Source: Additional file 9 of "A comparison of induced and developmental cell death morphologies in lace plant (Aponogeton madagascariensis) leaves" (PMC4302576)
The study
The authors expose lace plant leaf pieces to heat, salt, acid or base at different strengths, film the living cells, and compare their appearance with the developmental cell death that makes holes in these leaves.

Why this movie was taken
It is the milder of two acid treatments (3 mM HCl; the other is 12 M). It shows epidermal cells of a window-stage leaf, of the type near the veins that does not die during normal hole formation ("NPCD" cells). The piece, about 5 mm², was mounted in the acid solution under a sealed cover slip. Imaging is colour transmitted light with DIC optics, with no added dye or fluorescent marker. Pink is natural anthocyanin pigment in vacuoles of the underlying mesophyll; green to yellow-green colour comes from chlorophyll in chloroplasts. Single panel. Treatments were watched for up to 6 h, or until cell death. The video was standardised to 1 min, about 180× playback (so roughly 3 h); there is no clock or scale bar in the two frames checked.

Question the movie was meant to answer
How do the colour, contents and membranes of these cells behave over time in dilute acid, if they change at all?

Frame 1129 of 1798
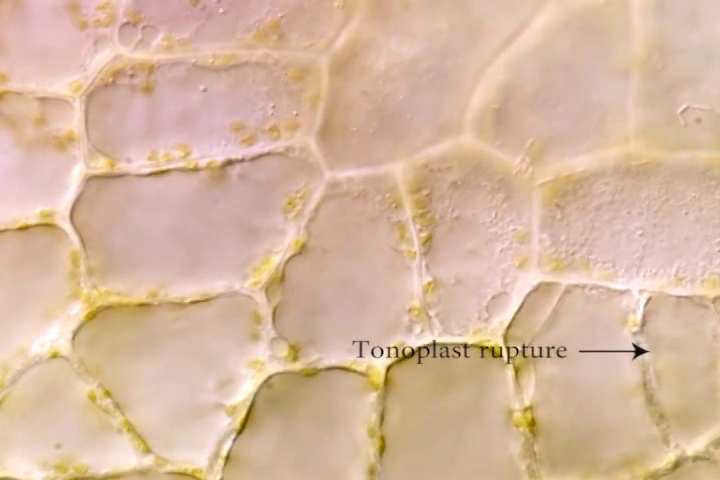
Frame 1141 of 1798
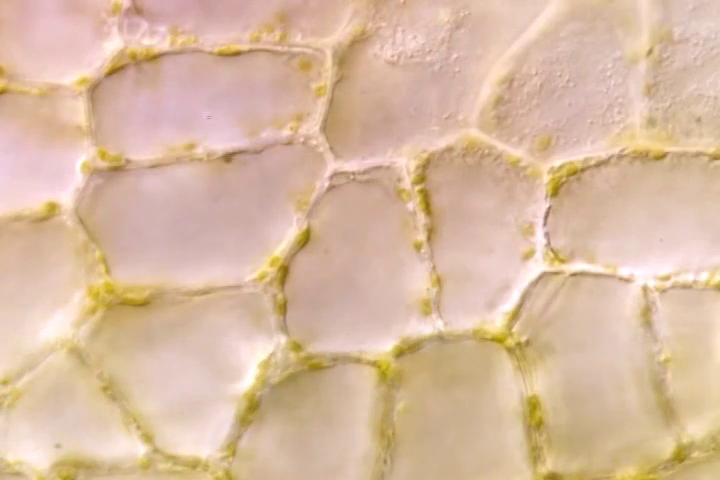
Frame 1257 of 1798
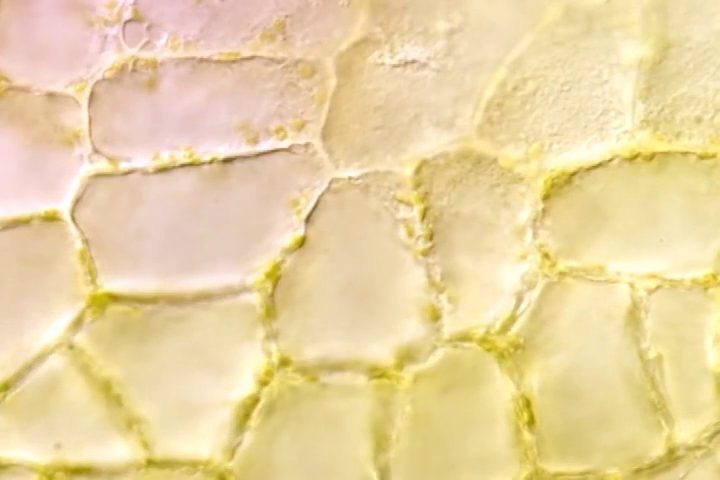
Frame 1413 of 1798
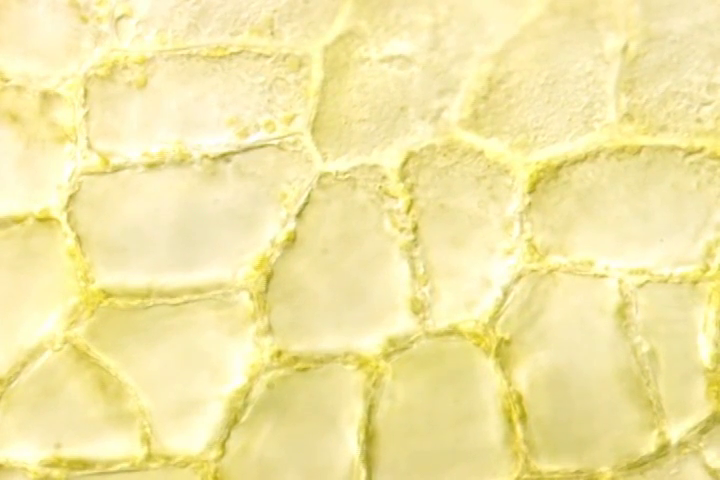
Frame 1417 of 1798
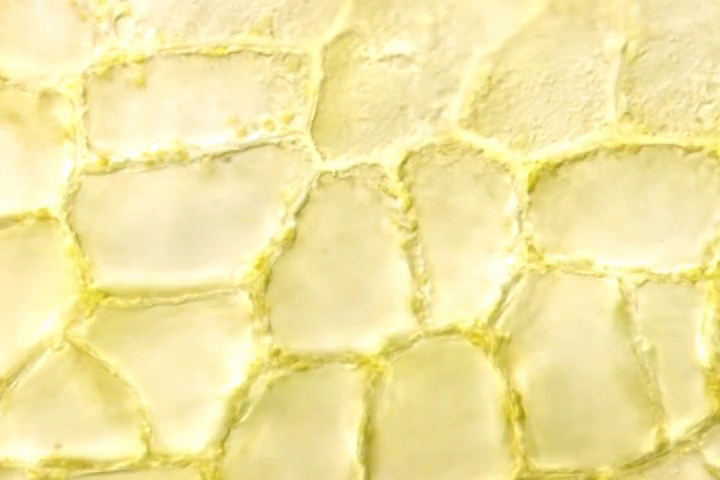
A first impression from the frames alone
Anthocyanin tint disappears as a travelling front, without visible reddening. Frames: tint is lost first on the right and lower right, then under the central cell, and last at the upper left. Knowledge: acid alone should keep anthocyanin red, and intact mesophyll vacuoles should retain it. Inference: vacuoles fail in sequence, and pigment is diluted or meets less acidic cytoplasm. The front could track acid entering from a cut edge, or a death signal passed between cells. The mild acid gives a different colour outcome from the strong-acid movie described in the notes.

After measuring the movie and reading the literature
Pink pigment fades from right to left
In one lace plant leaf piece dying in dilute acid, a little over half of the pink tint first fades slowly everywhere, and the rest then vanishes in about 11 minutes in a broad sweep from the right and lower right to the upper left, without turning redder.

What cannot be tested comes first. No cut edge is in view, mesophyll membranes are not resolved, and there is only one 3 mM HCl film. The cause of the front is therefore inferred, and the claim covers one leaf piece.

The pink under these epidermal cells is anthocyanin in mesophyll vacuoles. The first reader saw it leave from the right and lower right towards the upper left, without reddening. That is correct: in 12 of 12 image rows the right goes first in three colour measures, and in 16 to 18 of 18 columns the bottom goes first. Half-loss passes from about frame 1189 to 1298, about 11 minutes at the stated playback.

Two amendments matter. A median 56% of the red/green change is over before frame 1141. That slow fade covers the whole field but is further along at the right edge, 66-69% against about 54% at the left. And the front is broad, each spot taking about 72 frames for the middle half of its loss.

Artefacts do not explain the order. Red clips late, but green alone gives the same direction with R2 0.72. Blue/green agrees more weakly, R2 0.40 to 0.64 depending on method. Starting tint explains 26% of timing and nothing beyond position.

Other movies give mixed support. Base produces a cleaner front, through blue and green. 2 M salt, 12 M acid and 400 mM salt show no clear plane, and the water control shows no loss. So a front is possible but not routine in such pieces.

I favour graded failure of cells as acid damage progresses from one side, at about 0.55. Structural change in the epidermal plane follows the same general direction, but the match disappears once the overall gradient is removed. Cell-by-cell vacuole failure is thus not shown. Graded vulnerability with nothing travelling remains a serious rival at about 0.2.

The lack of reddening is no paradox. Common anthocyanins hydrate to colourless forms with an apparent pK of 2-3, so pigment in buffered tissue should look pale; the 12 M film, at extreme acidity, stays pink.

The paper already reports loss of colour in 3 mM HCl, shows it in Figure 4C,D, and tabulates the contrast with 12 M. A developmental gradient of pigment loss and death is well known in this plant. What is left as new is a modest detail: the order of the late fading in one piece.

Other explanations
1) Graded vulnerability, thickness or pigment load with nothing travelling (about 0.2): starting red/green is lower at lower right, and the slow fade was already more complete there. Against: starting tint adds nothing to position. Not excluded.
2) Death signal relayed from cell to cell, for example reactive oxygen (about 0.07): no direct evidence; the broad, graded front and the lack of a local match with structural change do not favour it.
3) Oxidative destruction of pigment in intact vacuoles (about 0.08 as main cause): could explain the slow 56% loss; not tested. The authors suspect reactive oxygen for heat-induced loss.
4) Starting-pigment gradient as a pure measurement effect (about 0.06): 26% alone, nothing beyond position; opposite sign in NaOH.
5) Clipping, exposure or colour correction as the source of the order (about 0.04): green alone agrees, and mean blue is steady.

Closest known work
Nearest: PMC4302576 (source, opened): same movie; reports loss of colour in 3 mM and retention in 12 M HCl. Left as new: only the spatial order of the late loss, and its timing after a slow fade, in one piece.
PMC3466136 (opened, passages): developmental death starts in the areole centre and moves to the margin, anthocyanin loss first. Same: spatial gradient of pigment loss and death. Differs: developmental, over days.
PMC5486552 (opened, passages): pigment-loss gradient with reactive oxygen and antioxidants; proposes that high anthocyanin offers resistance. No acid and no minutes-long sweep in the passages read.
PMC3581458 (opened, passages): vacuole collapse in Saintpaulia palisade cells with cytosolic acidification; cold trigger, no anthocyanin front in the passages read.
PMC6222895 (opened, passages): anthocyanin hydration to colourless forms, in vitro.
PMC11639682 (opened, passages): death waves in human cells at about 5.5 um/min; model for the relay rival only.

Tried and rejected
Red clipping, splice or refocus, and starting tint as causes of the order. Uncorrected motion as a death clock is confounded by refocus and brightening; the gain-free version supports only the overall direction and failed the residual test. The claim that the slow phase has no direction was dropped: it is weakly advanced on the right. A front as a general feature of treated pieces was dropped: no clear plane in 2 M NaCl, 12 M HCl or 400 mM NaCl. Literature searches for plant death waves, acid injury with anthocyanin loss and pigment bleaching found no report of this front.

